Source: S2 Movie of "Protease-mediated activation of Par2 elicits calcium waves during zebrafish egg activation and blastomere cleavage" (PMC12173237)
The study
The authors examine how zebrafish eggs are activated on release into water-like medium, a process that does not need sperm. They test serine protease inhibitors and mutants of a protease-sensitive receptor, and follow calcium, the egg coat (chorion) and early cell division.

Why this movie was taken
It is part of the protease inhibitor experiments. Unfertilized eggs were squeezed from a Tg(actb2:GCaMP6s) female, whose eggs carry the maternally deposited calcium sensor GCaMP6s (brighter when calcium rises). Left panel: egg activated in E2 medium alone (control). Right panel: egg activated in E2 with 5 mg/ml aprotinin, a peptide-based serine protease inhibitor. Fluorescence is shown in false colour (Fiji "16 colors": dark blue is low, through cyan, green and yellow to red, high). Eggs were imaged without mounting. The printed clock runs from 0 to 620 s after activation; 125 frames, so about 5 s apart. Scale bar 200 µm.

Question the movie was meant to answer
What does the calcium signal in the egg look like over time after activation, with and without the inhibitor?

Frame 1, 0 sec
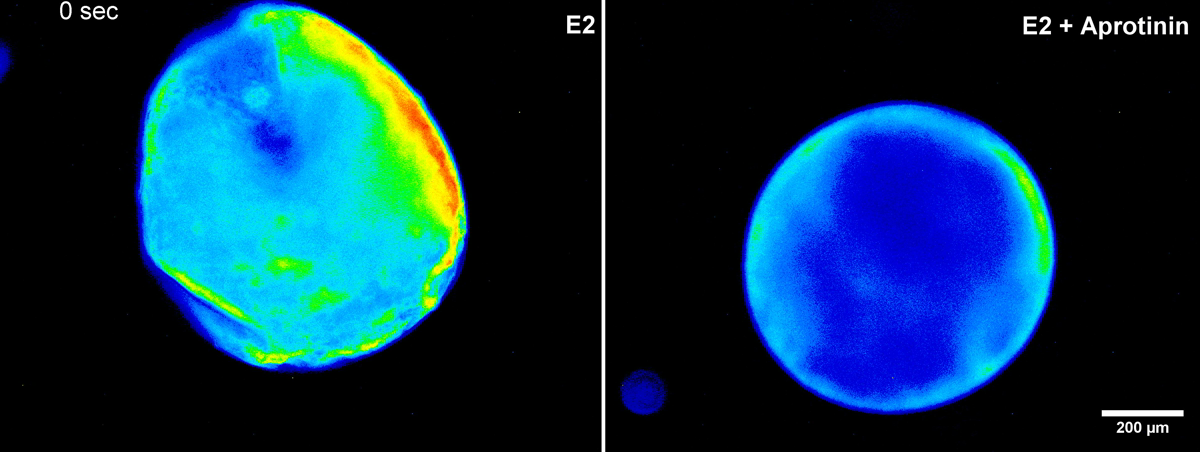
Each panel shows one unfertilized zebrafish egg, a single cell in which yolk is surrounded by and interlaced with cytoplasm, all inside a chorion. Before release it is arrested in meiosis II, with cortical granules docked beneath its membrane. In zebrafish, contact with a hypotonic medium is enough to trigger activation [PMC11302925], whereas in medaka the sperm does so [PMC12176225]; the calcium comes largely from the endoplasmic reticulum. The calcium drives cortical granule exocytosis, which lifts and hardens the chorion, along with meiotic completion and cytoplasmic flow toward the animal pole to build the blastodisc. The experiment asks whether a serine protease helps start or shape this signal, by blocking such proteases with aprotinin.

At clock zero the control egg already has strong GCaMP6s signal, highest in a broad cortical crescent along one side and moderate over much of the rest, with one sector beside the crescent still low. This suggests calcium release is under way, probably begun before the first image. Its creased, angular outline suggests a still-slack egg; the chorion itself is not labelled, so its lifting cannot be judged. The aprotinin egg is round and dim over its yolk-rich centre, with a modest rim and one brighter cortical arc.

The rim and crescent could partly reflect thicker cytoplasm holding more sensor, and the eggs may differ in orientation or exact start time, so this single frame cannot establish an inhibitor effect.

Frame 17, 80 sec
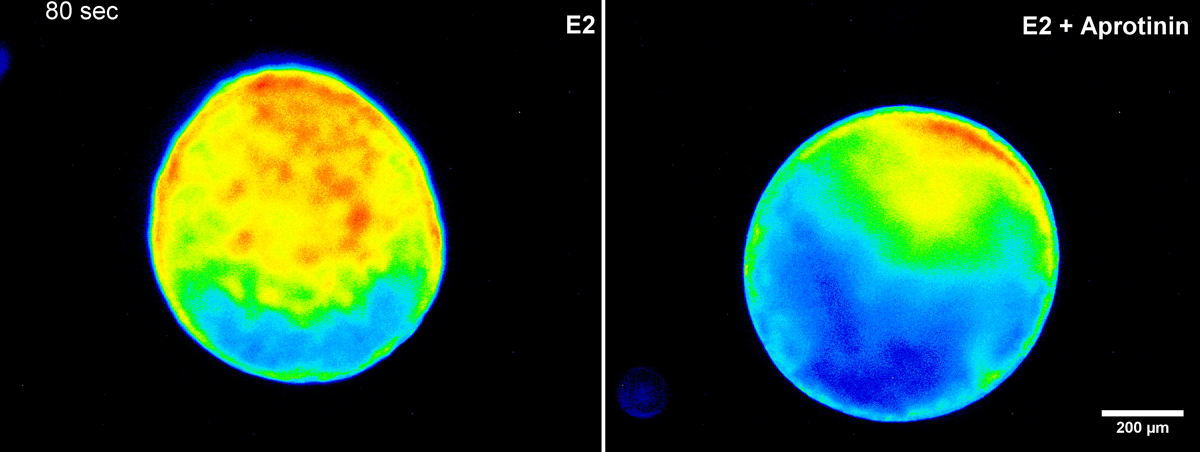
Both eggs release calcium in this interval, so aprotinin does not abolish the activation signal, but the rise differs in extent. In the control, GCaMP6s signal spreads inward from the cortical crescent while separate patches brighten on the far side by 15–25 s and the low sector beside the crescent fills last, by about 40 s. That suggests regenerative release, one site's calcium triggering its neighbours, from several places rather than one clean front; the patches may also be cytoplasmic islands rich in sensor. By 40 s about three-quarters of the egg is high, and it keeps climbing more slowly to 80 s, apart from one persistently lower cap. The brightest cortex also shifts from the flank to the side opposite that cap, while the interior patches do not turn with it, so this looks like a change in where calcium is highest and not a simple turn of the egg in view; rolling in depth is possible. The egg loses its creases and rounds up, most abruptly between 25 and 40 s, and its projected outline shrinks by nearly a fifth, probably through cortical tension and fluid redistribution, though focus softens at the same moment.

The aprotinin egg rises abruptly by 15 s beneath one cortical arc, which is brightest near 25–30 s. Its signal also moves inward, through a separate patch that merges with the arc, but stalls after about 30 s with only some 30% of the egg high, then holds nearly level. Weakened propagation is plausible, but differences in orientation or yolk distribution could contribute.

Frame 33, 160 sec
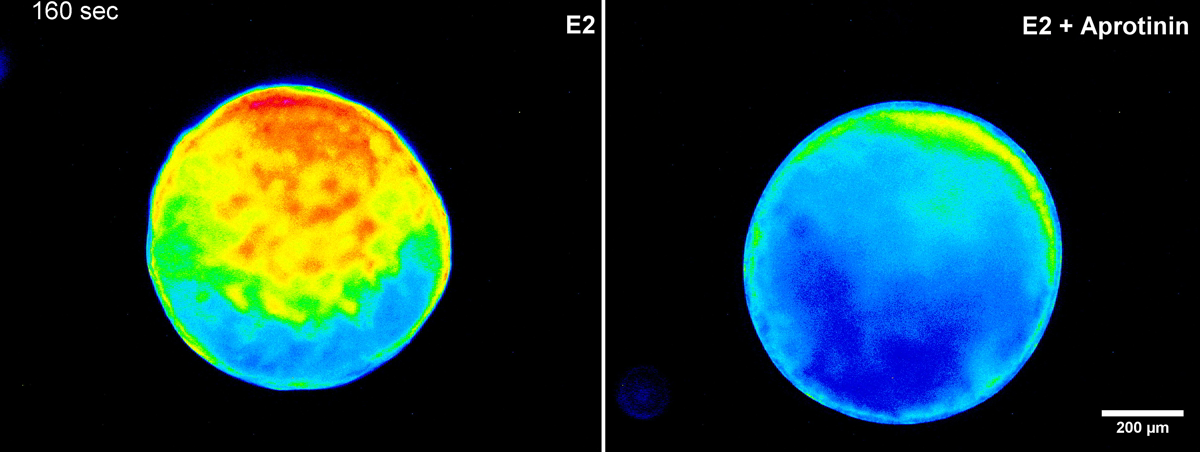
The two eggs now differ in how long calcium stays up as well as how far it spreads. The control holds its GCaMP6s signal high through its middle, and the cortical crescent climbs to a much stronger level by about 130–145 s and stays near it. Release there probably still matches removal by ER and plasma-membrane pumps. Cytoplasm gathering at that side could add sensor, if it is the animal pole. The flanks, in contrast, lose signal steadily, so the low cap extends up both sides while its border beneath the middle of the egg stays put; release is therefore already failing or being outpaced there. The interior resolves into bright islands and strands, probably cytoplasm between yolk globules, though a one-step focus change near 130 s sharpens these and accounts for part of the crescent's rise. The control is still tapered at 80 s; it now becomes rounder, with a slightly uneven surface.

In the aprotinin egg, calcium falls without spreading further. The inner signal declines from the start of the interval and the cortical arc follows from about 110 s, both falling faster after 135–150 s and leaving a weakened cortical arc. Clearance apparently outpaces release, consistent with a transient that is not sustained when proteases are inhibited, though this is one egg per condition.

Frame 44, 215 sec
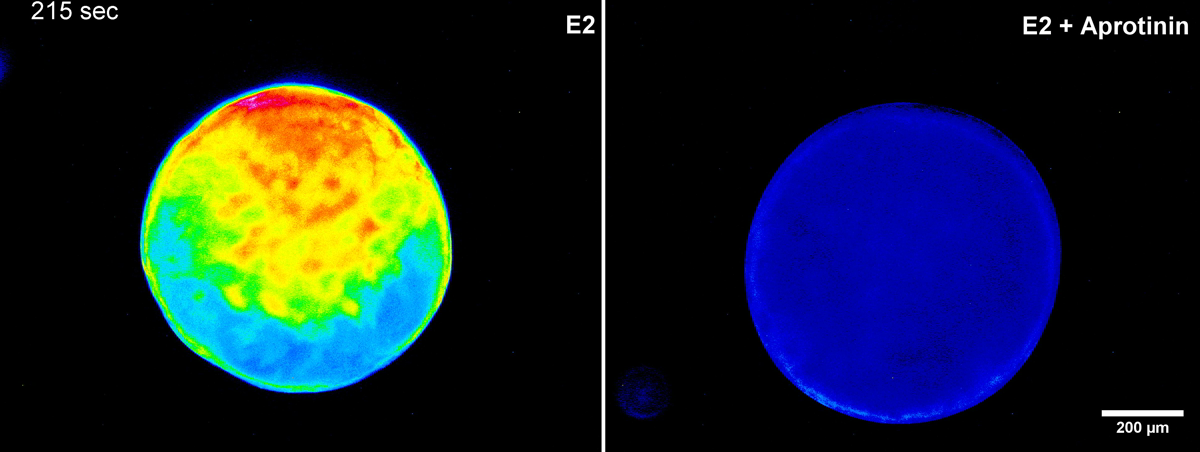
The aprotinin egg loses nearly all of its calcium signal in this interval, while the control sustains its own. GCaMP6s signal falls to a nearly uniform low level by 215 s, below where this egg stood at clock zero, so it was probably already partly activated then. The interior empties first, by about 190 s; the strong cortical arc collapses alongside it, and the last faint signal lingers in the cortex opposite the arc. Such a trailing edge could mean the far cortex was activated later or clears more slowly. The sensor responds within seconds, so this decline reports pumps outpacing release. The egg keeps its outline, which argues against lysis. Near-loss of the arc also makes thicker, sensor-rich cytoplasm an insufficient explanation for its earlier brightness.

The control's crescent strengthens to its highest level at about 185–195 s and then barely eases, while its flanks keep dimming, so that the low cap climbs further up one side, and its outline rounds further. Release near the crescent is probably still being renewed, perhaps through protease-dependent signalling.

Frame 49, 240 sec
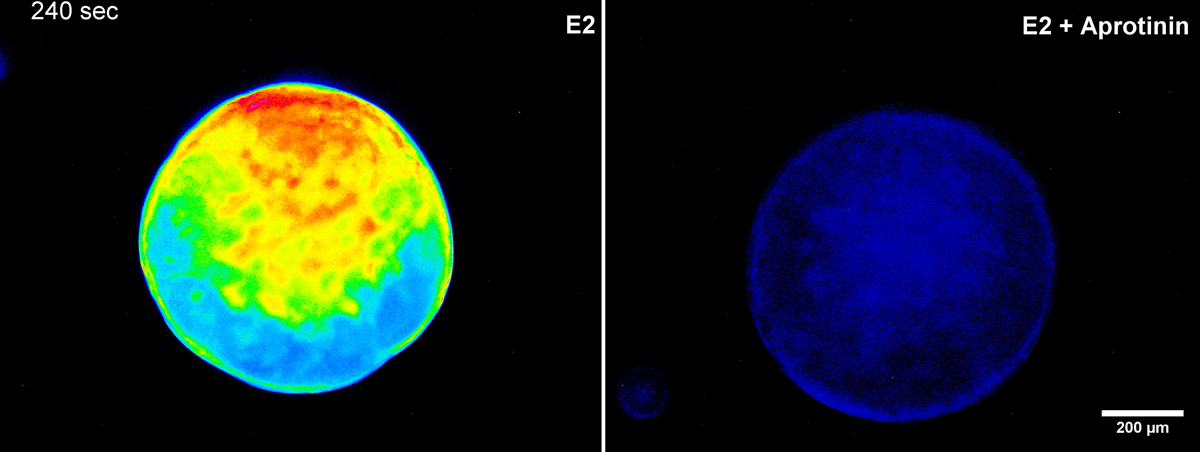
The aprotinin egg is still clearing calcium. The last active-looking cortex, opposite the original arc, fades steadily but remains faintly visible at 240 s, with no new release site taking over. The rest of the egg dims unevenly: flank patches drop out first, leaving a faint, ragged central area and a thin rim. This remnant probably reflects near-resting GCaMP6s fluorescence where cytoplasm is thicker or less displaced by yolk, or background fluorescence from the yolk itself, though slightly slower clearance there is possible. The visible outline also narrows slightly, perhaps because the cell contracts, or only because its dim edge drops below detection.

The control egg stays on its plateau. Its crescent has stopped climbing and its brightest spot eases slightly, while the boundary with the low cap barely moves. Release and removal therefore look close to balanced, with no sign that calcium is still spreading.

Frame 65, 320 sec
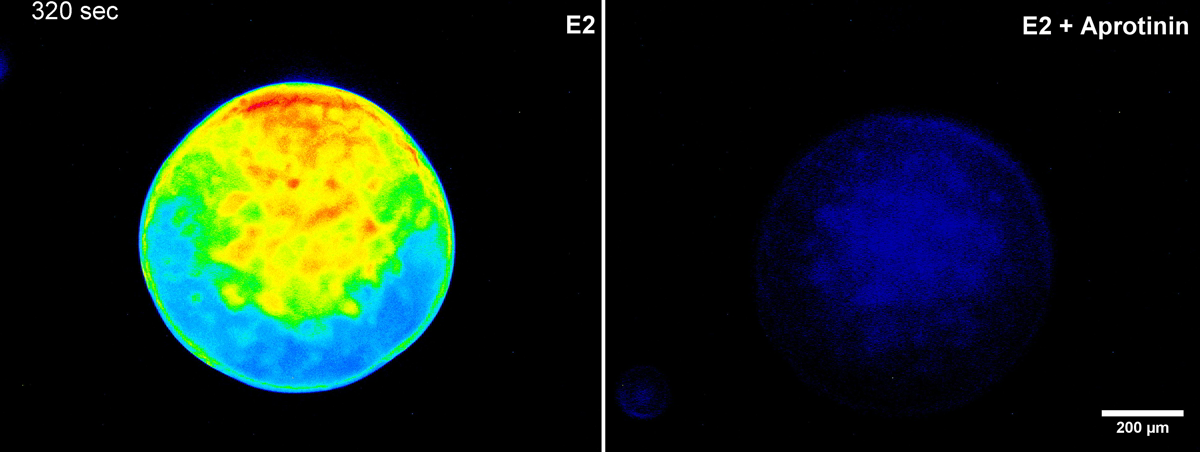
The control egg continues a very slow decline that now reaches its crescent, while the aprotinin egg settles at a low, steady level. In the control, the strongest GCaMP6s signal shrinks to a thin band under the cortex by 320 s, and the cytoplasm beneath it dims more than the middle of the egg does. Removal is probably exceeding release slightly there, though some bleaching is possible. The boundary with the low cap holds beneath the middle and creeps only a little up one flank, so this looks like a gradual fade in place rather than a retreating wave. Most of the remaining bumps in its outline smooth out, nearly completing the slow rounding.

In the aprotinin egg, the cortex opposite the original arc keeps a fading trace of signal until about 265–280 s. The central patch then barely changes, which favours resting sensor or background fluorescence over slow clearance. No second release appears.

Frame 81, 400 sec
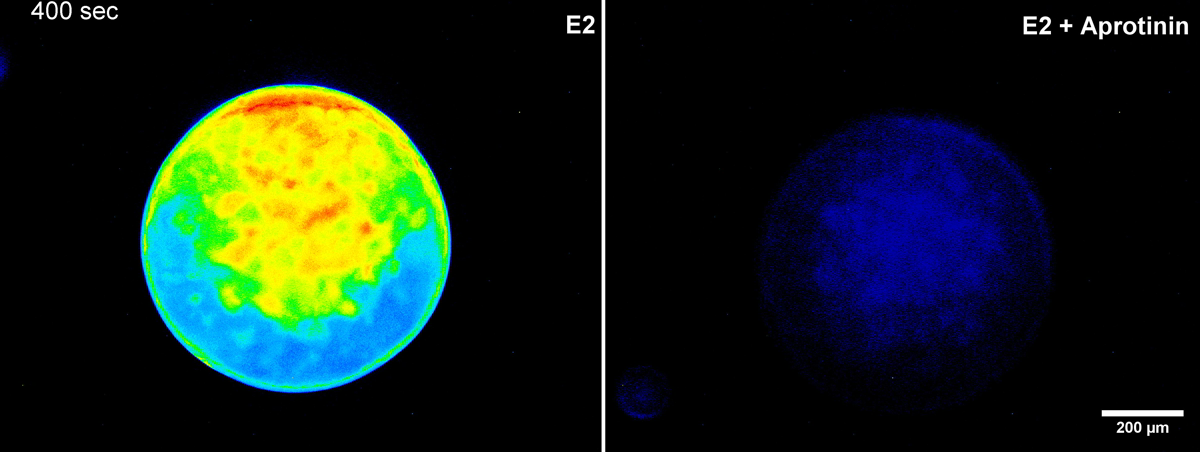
The control egg still holds calcium high more than six minutes after activation, with only a very slow regional decline. GCaMP6s signal weakens in the cytoplasm beneath the cortical crescent and along one adjoining stretch of cortex, while the strongest subcortical band persists and becomes slightly more continuous. The middle of the egg does not dim at all, and uniform bleaching alone would not produce that pattern. Release may be lasting longer near the crescent's edge and in the middle, or sensor-bearing cytoplasm may be slowly collecting there. The interior islands and the border with the low cap keep their positions to within a few micrometres, so neither large-scale streaming nor a moving calcium front is evident. The outline becomes slightly rounder and more compact.

The aprotinin egg stays at its low level, with a faint central remnant and no new release. Its calcium response therefore remains a single transient so far, and the contrast with the control's sustained signal persists.

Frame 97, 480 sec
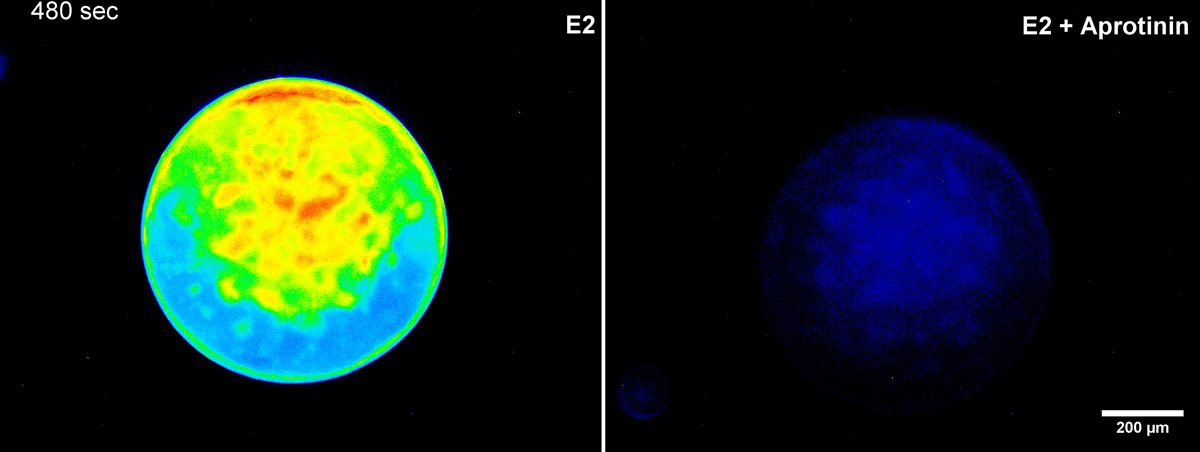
The control egg redistributes its sustained signal slightly instead of shutting it down. GCaMP6s signal keeps easing in the cytoplasm beneath the cortical crescent, and the subcortical band weakens a little by 480 s. Meanwhile, a few islands near the middle of the egg gradually brighten and enlarge, so the decline is not a uniform fade or simple bleaching. Sensor-bearing cytoplasm may be pooling between yolk globules there, as internal flow toward the blastodisc begins; locally persistent calcium release or a small focus shift could look the same. The islands and the border with the low cap largely keep their arrangement as the whole egg drifts slightly, so neither a travelling calcium wave nor clear bulk streaming is seen. The egg becomes marginally more compact, perhaps through continued cortical contraction.

The aprotinin egg does not visibly change. With no second release by eight minutes, its early transient shows no sign of converting into a delayed plateau.

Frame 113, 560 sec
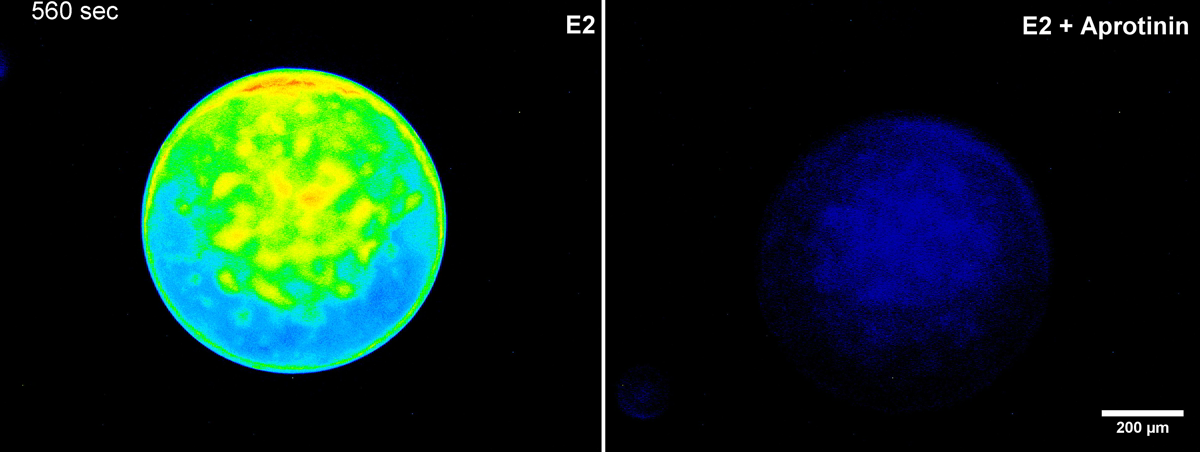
The control egg begins to bring its calcium down in earnest, so its plateau is ending more than eight minutes after activation. GCaMP6s signal in the interior starts to slip at about 490 s, then falls progressively faster, losing most after 520 s. The central islands that had been brightening fade in place, and the signal between islands drops further, leaving them more isolated. Removal by ER and plasma-membrane pumps is probably now outpacing release across much of the egg. The dimming occurs over a wide area with no travelling front, and its acceleration argues against steady bleaching alone.

The subcortical band beneath the crescent weakens less. Release may last longer there, or sensor-bearing cytoplasm may be draining toward it, but the band does not brighten as simple relocation would predict. The islands' fading also weakens the earlier idea that sensor was pooling in them.

The aprotinin egg remains at its low level, and the control, though declining, is still far above it.

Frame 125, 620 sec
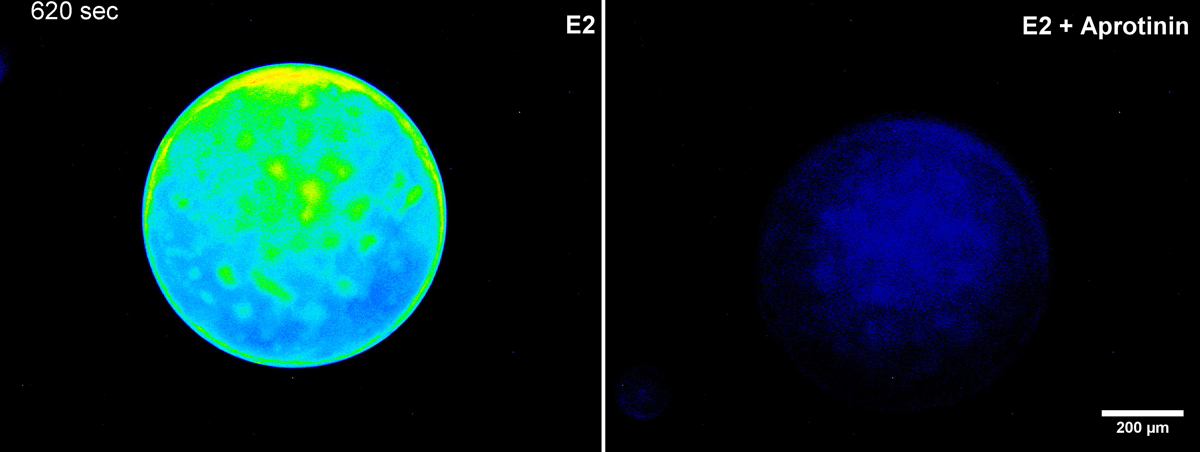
The control egg is now clearing calcium through most of its interior, and the decline that steepened around 520 s continues steadily to the end of the movie. GCaMP6s signal between the islands falls first. The islands then shrink and fade in place, with those near the middle of the egg lasting longest. The low cap barely dims, so its border dissolves as the neighbouring interior drops toward its level, not because a front sweeps across. Such uneven loss again favours pumps outpacing release over bleaching.

The crescent loses its strongest band but remains the brightest part as a compact, lens-shaped zone, and a thin cortical rim also persists. This could be lingering release, or sensor-rich cytoplasm forming an early blastodisc, some of which already gathers at the animal pole during oocyte maturation [PMC10284390]; calcium signal alone cannot separate them.

The aprotinin egg does not change. In this pair, the egg in inhibitor shows an initial calcium rise that spreads through only part of the cell and lacks the roughly eight-minute plateau, consistent with serine protease activity helping to spread and sustain release. By 620 s the control has come back only to about its average level at clock zero, when release was already under way, so it has not reached baseline.

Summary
An unfertilized zebrafish egg waits in meiosis II until water-like medium triggers calcium release, largely from the endoplasmic reticulum. That calcium drives cortical granule exocytosis, meiotic completion and cytoplasmic flow to the animal pole [PMC11302925].

The control egg already had high GCaMP6s signal at 0 s. Calcium rose across about three-quarters of the cell by 40 s, except for one low cap, and the brightest cortex shifted from the flank to the side opposite that cap. The egg as a whole peaked near 100 s and its crescent at about 185–195 s. A slowly easing plateau followed while the flanks dimmed and the egg rounded up. From about 490 s, and faster after 520 s, calcium fell in place, probably as pumps outpaced release, but a lens-shaped crescent, cortical rim and scattered islands were still elevated at 620 s.

The aprotinin egg rose by 15 s beneath one cortical arc, spread inward until about 30 s and stalled with some 30% of the egg high. It held nearly level to about 90 s, fell steeply after about 150 s, and reached a low level by about 280 s. No second release followed. Serine protease activity may therefore help spread and sustain release.

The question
The movie partly answers the question. It shows the two time courses clearly: in E2, a widespread rise, a plateau of roughly eight minutes and incomplete decline; with aprotinin, an early, more restricted transient lasting under five minutes. The 40 and 80 s frames show the difference in spread, 320 and 480 s show plateau against low signal, and 620 s shows the control still elevated. Control eggs in three companion recordings also stayed high for several minutes but had fallen to roughly 40–65% of their peak display level by 480 s, so this control is at the long end. A second inhibitor, benzamidine, gave a similarly restricted, short transient.

It does not establish cause. There is one egg per condition, the onset precedes the first frame, and the eggs may differ in orientation or quality. Nor does it identify the protease or its target, or show whether the chorion lifted.

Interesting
1. The control's low cap kept a fixed border beneath the middle of the egg from about 50 to 540 s, but climbed both flanks until about 320 s. It could be yolk-rich cytoplasm with little sensor, or a region with weaker release; the flanks, which were high first, must also have lost calcium or sensor. High confidence in the pattern, low in the cause. Test: ratiometric calcium imaging with ER and yolk labels, in eggs of known orientation.

2. Both eggs concentrate signal in one cortical arc, but the control's brightest cortex moved within about 80 s, so its final lens is not where its first crescent was. The lens may be the animal pole, with release sites or gathering cytoplasm, and the first crescent may mark where release began. Moderate confidence. Test: co-image a calcium-insensitive cytoplasmic marker and the micropyle or meiotic spindle.

3. The control egg lost its creases, mainly between 25 and 40 s, shrank in projected outline by nearly a fifth by 80 s, and kept rounding for minutes as calcium stayed high, whereas the aprotinin egg was round from the start. Calcium-driven cortical tension could contribute, but recovery from squeezing, rolling or the simultaneous focus change could too. Low confidence. Test: replicate eggs with cortical actomyosin imaging, calcium chelation and myosin inhibition.

